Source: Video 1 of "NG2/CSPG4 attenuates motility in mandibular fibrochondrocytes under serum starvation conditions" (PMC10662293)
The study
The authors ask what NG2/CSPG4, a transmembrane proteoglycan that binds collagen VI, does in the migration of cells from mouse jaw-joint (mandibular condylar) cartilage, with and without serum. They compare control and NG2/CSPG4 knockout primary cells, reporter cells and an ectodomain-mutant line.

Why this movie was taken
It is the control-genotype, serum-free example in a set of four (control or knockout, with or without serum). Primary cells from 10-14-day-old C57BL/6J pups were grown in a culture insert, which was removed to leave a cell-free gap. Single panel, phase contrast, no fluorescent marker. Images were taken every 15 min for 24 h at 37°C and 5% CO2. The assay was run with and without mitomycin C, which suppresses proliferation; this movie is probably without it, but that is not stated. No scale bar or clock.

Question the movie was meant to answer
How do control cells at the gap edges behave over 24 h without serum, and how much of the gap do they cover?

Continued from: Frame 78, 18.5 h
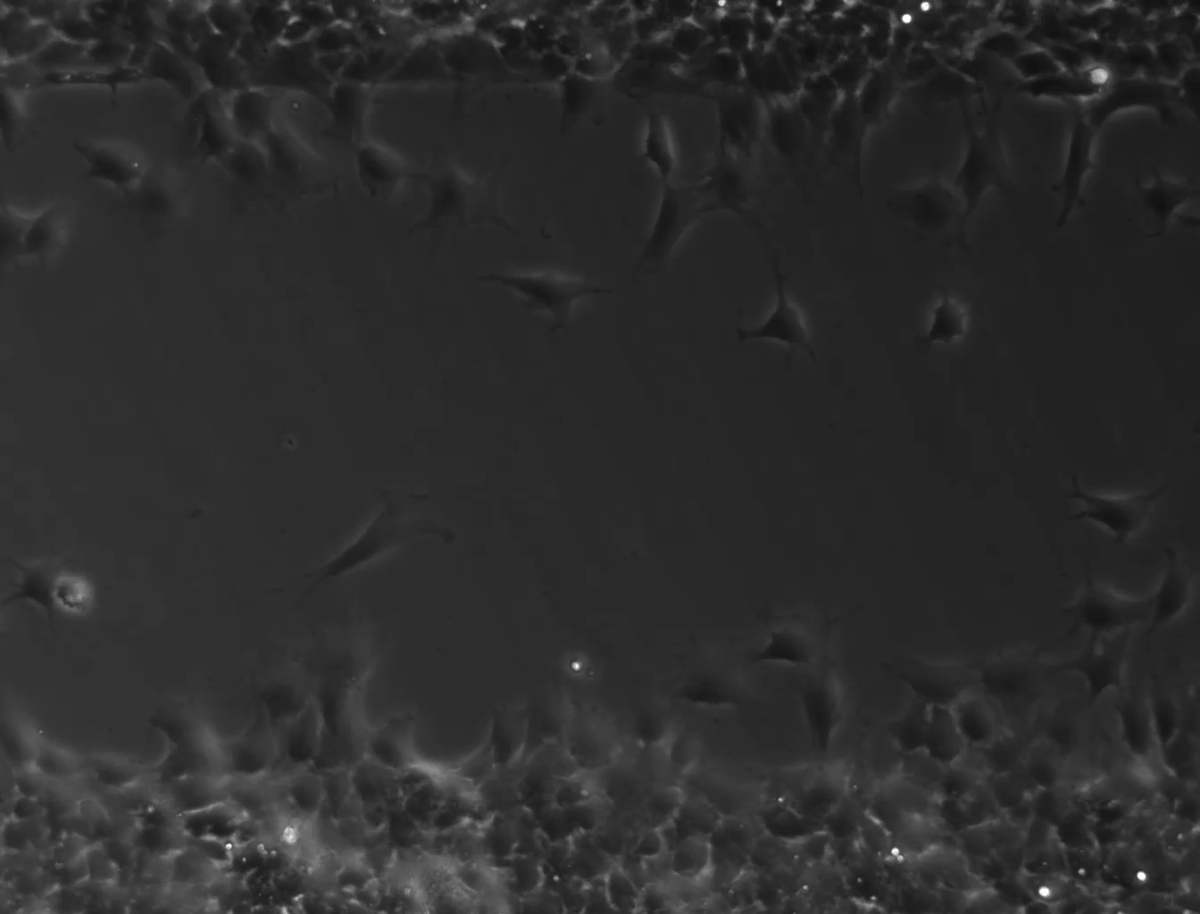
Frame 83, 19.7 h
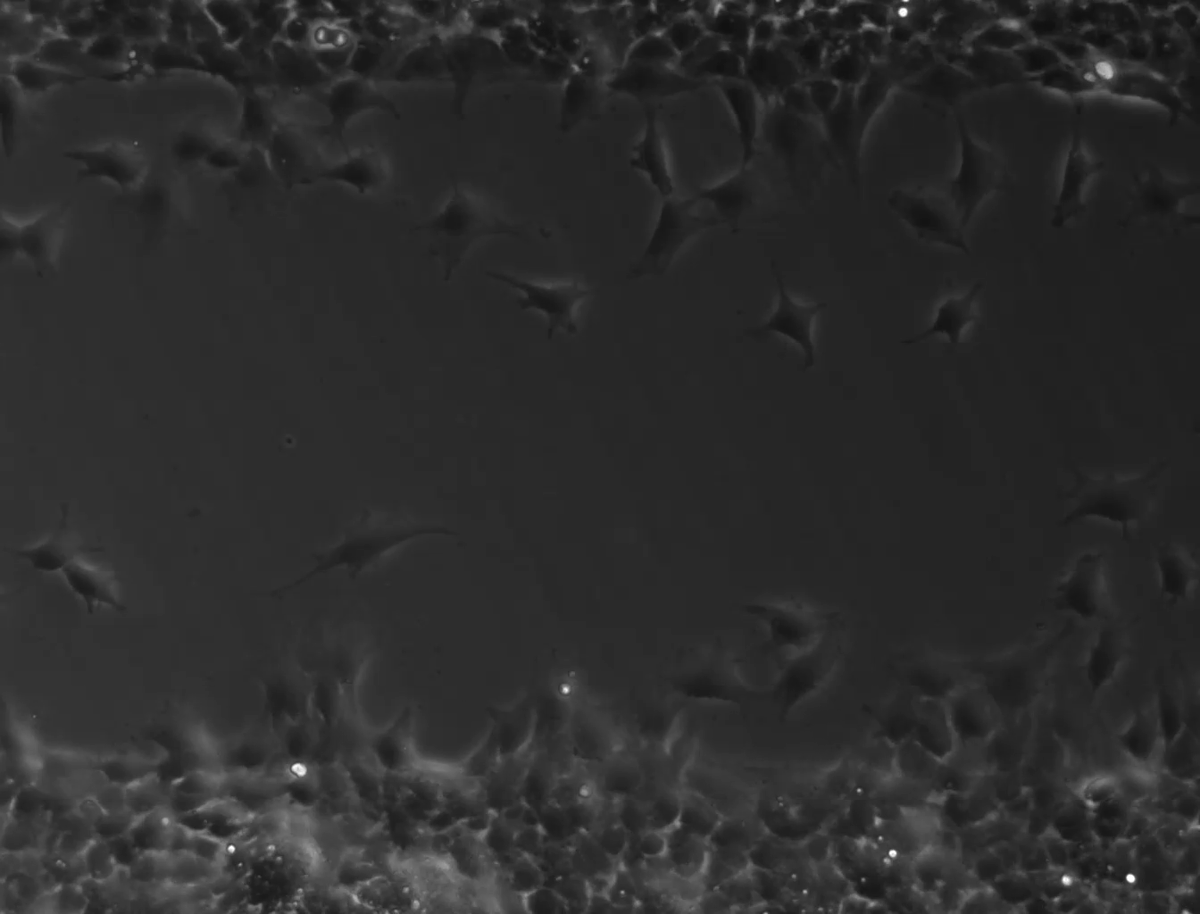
The cell that rounded beyond the bowed margin does not divide. It elongates by 18.7 h, loses most of its bright rim by 19.0 h and is a spiky spindle by 19.2 h. Only it and its partner are visible, as before. A transient cortical contraction with partial loss of adhesion, then re-spreading, fits best. Mitosis does continue in the upper sheet, where a cell ringed at 19.4 h is a pair at 19.7 h.

The pioneer's wider front fails to hold: its fork collapses into one long arm running largely along the gap, and the body gains no ground, consistent with unstable grip. The upper escapees retract strands and extend new ones with little net advance.

Displacement is clearer below. The mid-margin follower shortens, then moves up against the cell ahead, and the far-end leader spreads and edges outward. At the upper margin, a spindle's link to the sheet thins to a strand by 19.7 h, probably under tension. Most of the gap remains open.

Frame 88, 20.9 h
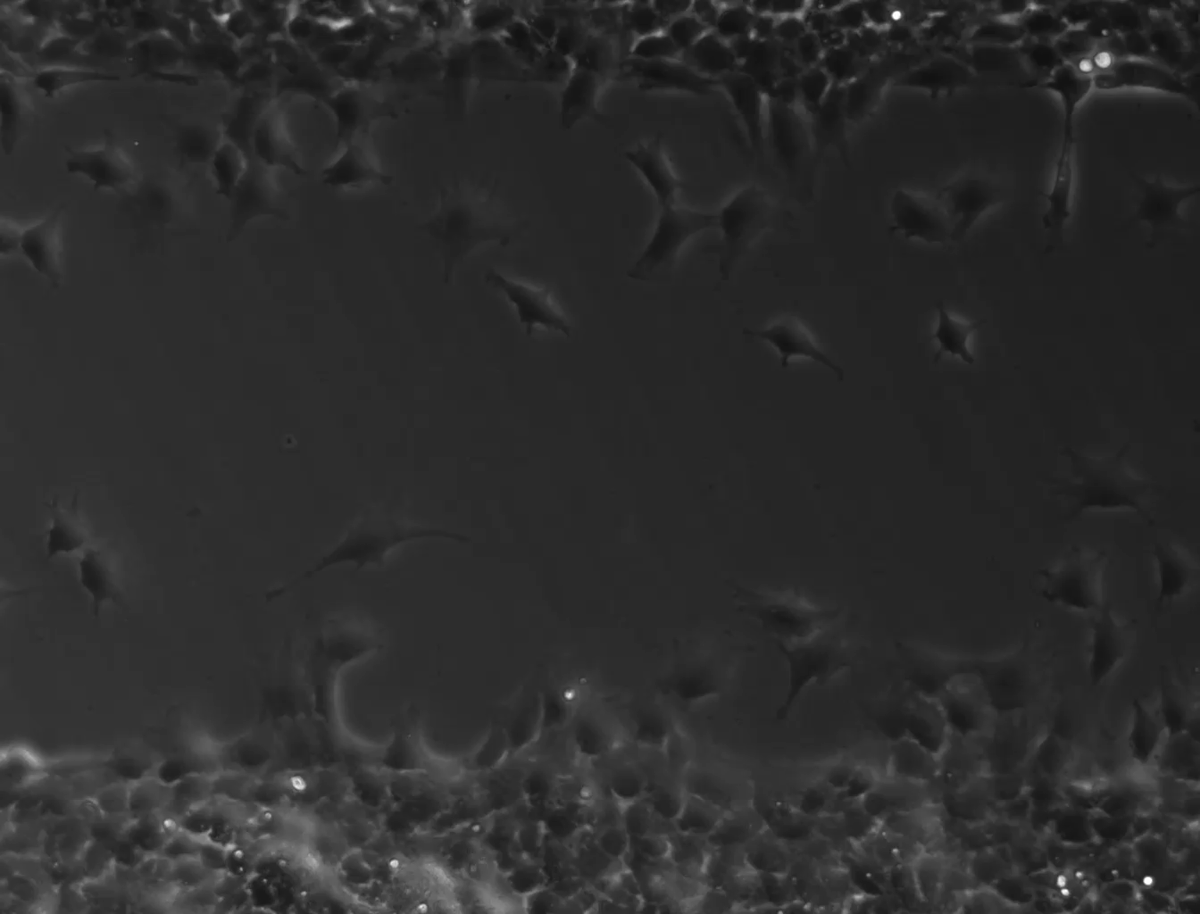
Rear links give way across the upper margin, so several fibrochondrocytes convert stored stretch into forward movement. Two members of a three-cell chain lose their strands to the sheet, the first by 20.2 h, while staying in contact with the third. A nearby elongated cell shortens away from the sheet by about 20.4 h. These sheet links were probably the weaker anchorage under actomyosin tension. As cells leave, the upper sheet's edge settles back to within about 2% of the gap width from its starting line, so dispersal does not add much cover. The spindle with the thin tether does not release: it narrows, and by 20.9 h its stalk ends in a cone at the sheet edge, as if the sheet resists the pull.

Below, a cell behind the pioneer moves its body outward abruptly between 20.6 and 20.9 h, trailing a long neck, while an edge cell by the formerly bowed margin collapses back. The touching pair shifts outward together; the pioneer remains stalled and bipolar.

Division continues: the upper pair seen at 19.7 h flattens, and a lower-sheet cell rings at 20.2 h and looks divided at 20.4 h. The unspread upper cluster again shows two bodies, one smaller. Most of the gap remains open.

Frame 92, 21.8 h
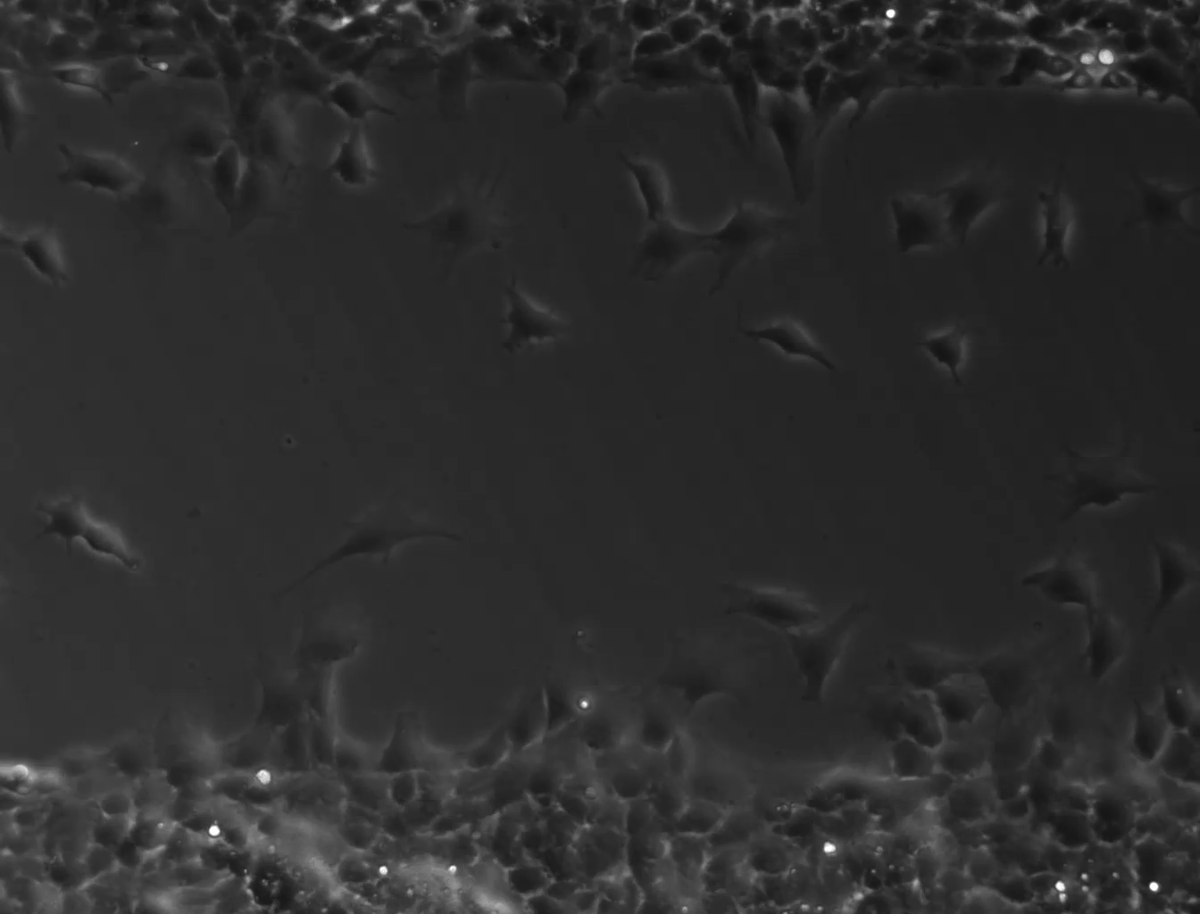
The long-held tether at the upper margin finally breaks. The spindle-shaped fibrochondrocyte is still joined to the sheet by its thin strand at 21.1 h. By 21.4 h it is free, and the cone at the sheet edge has flattened, so both ends were probably under tension. The cell shortens but its body gains little ground, so losing a rear link does not guarantee advance.

Below, the mid-margin follower withdraws its rear and extends an arm into the gap beside its partner, probably repolarising. The inner cell of the touching pair swings in behind its mate, with its tail pulled in by 21.6 h. Three upper escapees contract around 21.4 h and then re-extend, with slight gain at most, while an upper-edge cell sharpens into a point facing the gap.

The cell behind the pioneer stays tethered, showing that its abrupt move did not complete detachment. The pioneer remains bipolar and stalled. The round upper pair still has not spread, and most of the gap remains open.

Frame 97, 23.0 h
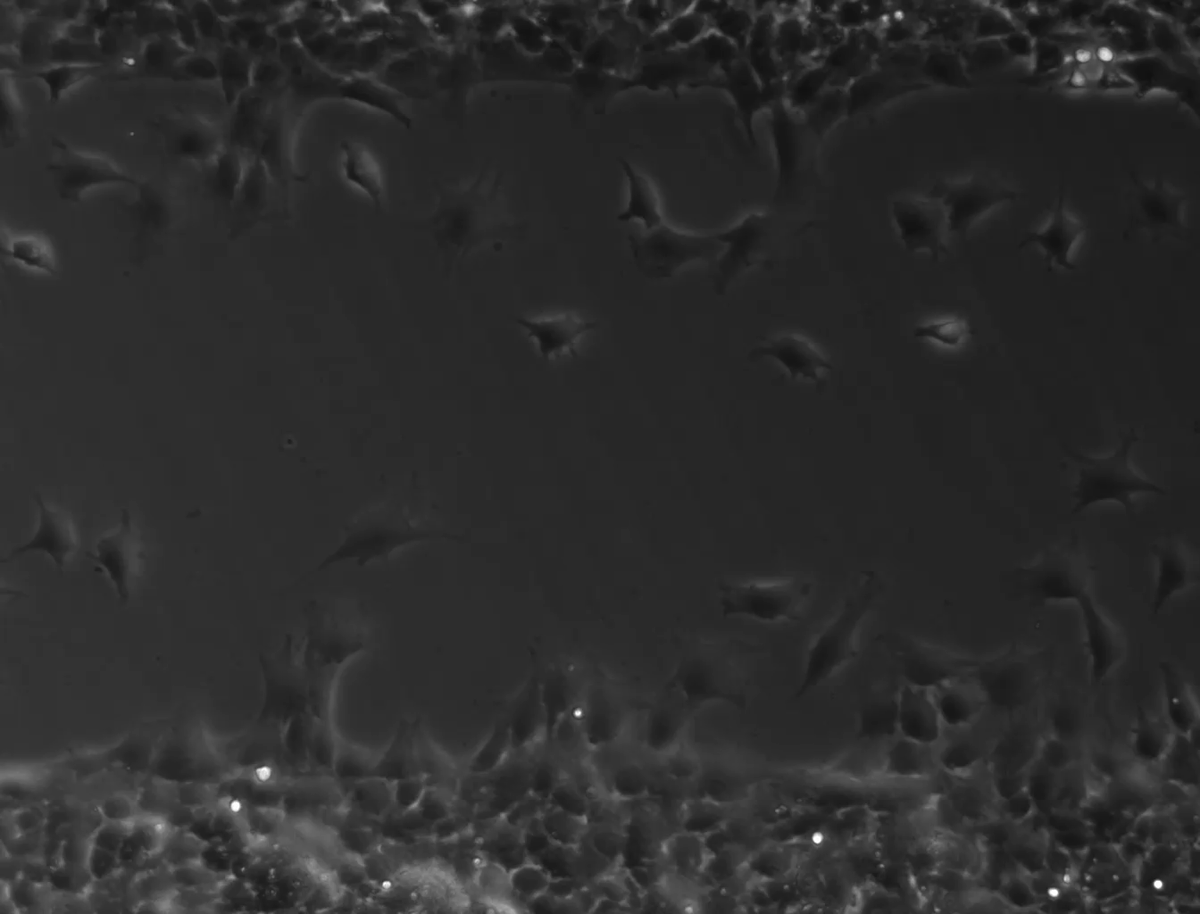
Two of the furthest upper escapees suddenly let go of their spread shape, then re-adhere. One triangular fibrochondrocyte becomes a refractile sphere by 22.1 h, stays round through 22.6 h, puts out a dark foot at 22.8 h and is spiky and spread by 23.0 h. The other, already compact, is round by 22.6 h and begins to elongate by 23.0 h. Each remains one visible cell, so, as at 18.5 h, cortical contraction with adhesion loss fits better than completed division, although failed cytokinesis cannot be excluded. Neither gains clear ground outward. Sparse adhesive ligand without serum may make such lapses easier.

True division looks different and still occurs: in the upper sheet, beside the broken tether's former anchorage, a cell ringed at 22.1 h is a pair at 22.3 h and is flat by 22.6 h. Close by, a third bright body joins the unspread pair by 22.8 h, perhaps another dying cell.

Contacts also loosen below: the touching pair beyond the formerly bowed margin separates progressively into two spiky cells, and the mid-margin partners part by 23.0 h as the follower narrows. The pioneer's rearward arm shortens, but its body barely advances, and the cell behind it stays tethered. Near the end of the recording, most of the gap remains open.

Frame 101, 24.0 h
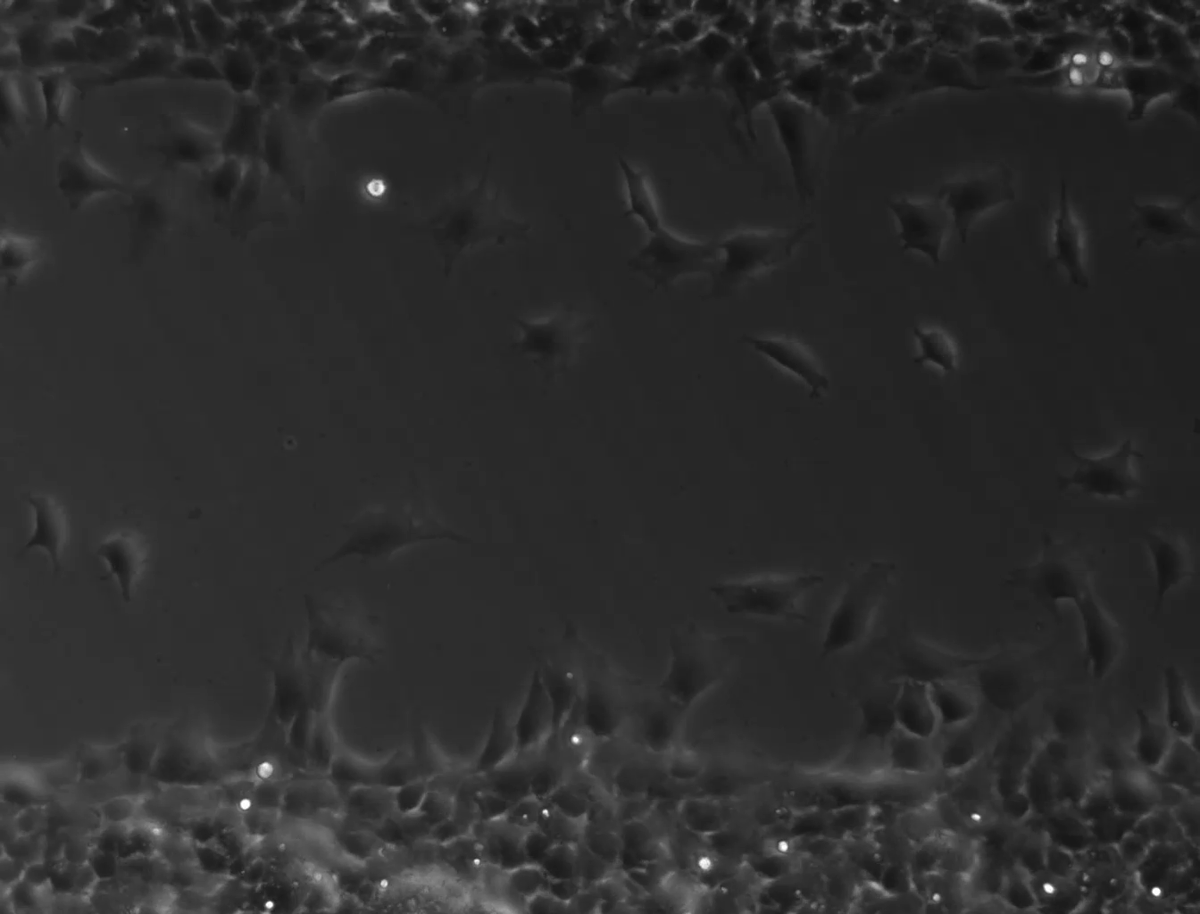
The fibrochondrocytes end the recording still dispersing singly, with adhesion as labile as ever. An upper escapee is a spread spindle until 23.5 h, then a refractile sphere by 23.8 h and still round at 24.0 h. It is either entering mitosis or contracting its cortex and losing grip, and the movie ends before daughters or re-spreading can decide.

Polarity remains reversible: a pointed upper-edge cell withdraws to lie along the margin, while two others there turn to face the gap. A star-shaped escapee lengthens into a spindle toward the gap with little net gain. The lower mid-margin follower pulls in its rear by 23.3 h, but its front gains little. The pioneer stays stalled, and the cell behind it tethered.

After 24 h without serum, control cells still protrude, pull and spread, and were dividing until shortly before the end. They cover only about a fifth of the original gap: much of the upper edge is back near its starting line, the lower has moved about 6% of the gap width, and scattered escapees leave the centre open. Persistence and grip, rather than motility itself, are probably limiting. NG2's contribution requires the knockout comparison.

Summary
Mandibular fibrochondrocytes invade free space by protruding, gripping the substrate, contracting and releasing the rear. Here, without serum, they do so mostly one cell at a time. A lower-edge pioneer protrudes within the first hour; upper-edge cells spread early and are elongated into the gap by about 6.5 h. From about 10 h, cells leave both sheets, often by stretching until a tail or tether gives way (10.6, 14.2, 20.4 h), probably under actomyosin tension. Release does not always bring advance: the cell freed at 21.4 h gained little ground.

Direction is labile. Escapees become star-shaped, bipolar or sideways, and contacts form and break. The pioneer moves in bursts (6.2–7.9 h; 17.3–18.7 h) and gains almost nothing after 18.7 h. Divisions recur from about 2.2 h to at least 22.3 h, and some daughters point into the gap. Late on, escapees round up and re-spread without visible division. At 24.0 h single cells are dispersed ahead of sheets that have moved little. Adhesion, NG2 and signalling were not visible, so their roles are inferred.

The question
Control edge cells polarise (6.5 h), detach and scatter (13.4, 18.5 h), and migrate with poor persistence. By 24.0 h they cover about a fifth of the original gap (16–22%, depending on how cell edges are detected). Most of that is reached by about 16 h. Afterwards escapees spread further into the middle, but total cover barely rises, because the upper edge, which had advanced about 7% of the gap width, falls back to within about 2% of its starting line. The lower edge ends about 6% forward. The furthest escapees from each side have crossed roughly two-fifths of the gap, and it does not close. The blurred lower margin at 0.0 h and missing scale limit precision, and division means coverage is not pure migration. In the companion serum-fed control field the gap is almost filled by 24 h, and in the serum-free knockout field the sheets fill more of it than here. Single fields cannot measure what serum or NG2 contributes.

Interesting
Escapees round and re-spread as one visible cell (18.5–19.2 h; 22.1–23.0 h). This could be cortical contraction with weak adhesion, or failed cytokinesis. I am fairly sure of the event but unsure of the cause. DNA and actin reporters, added collagen VI or fibronectin, and ROCK inhibition would help separate these.

By 24.0 h both margins have smooth inward arcs between outward-reaching cells, and a tether's cone at the sheet edge flattened when it broke (21.4 h). The sheet may be under tension that resists advance, and losing its leaders may let the edge recoil. In tendon fibroblasts, collagen VI bound by NG2 is thought to stabilise the trailing end of migrating cells (PMC7072441), so the long rear links here are a sensible place to look for NG2. I am moderately confident of the tension. Laser cuts, traction maps, myosin inhibition and NG2 imaging could test it.

Divisions continue about 22 h into the recording, and some daughters settle toward free space. Division is well supported; autocrine growth signalling and guided repolarisation are guesses. EdU pulses, mitomycin C, receptor inhibitors and daughter tracking at the edge versus deep in the sheet could test these.

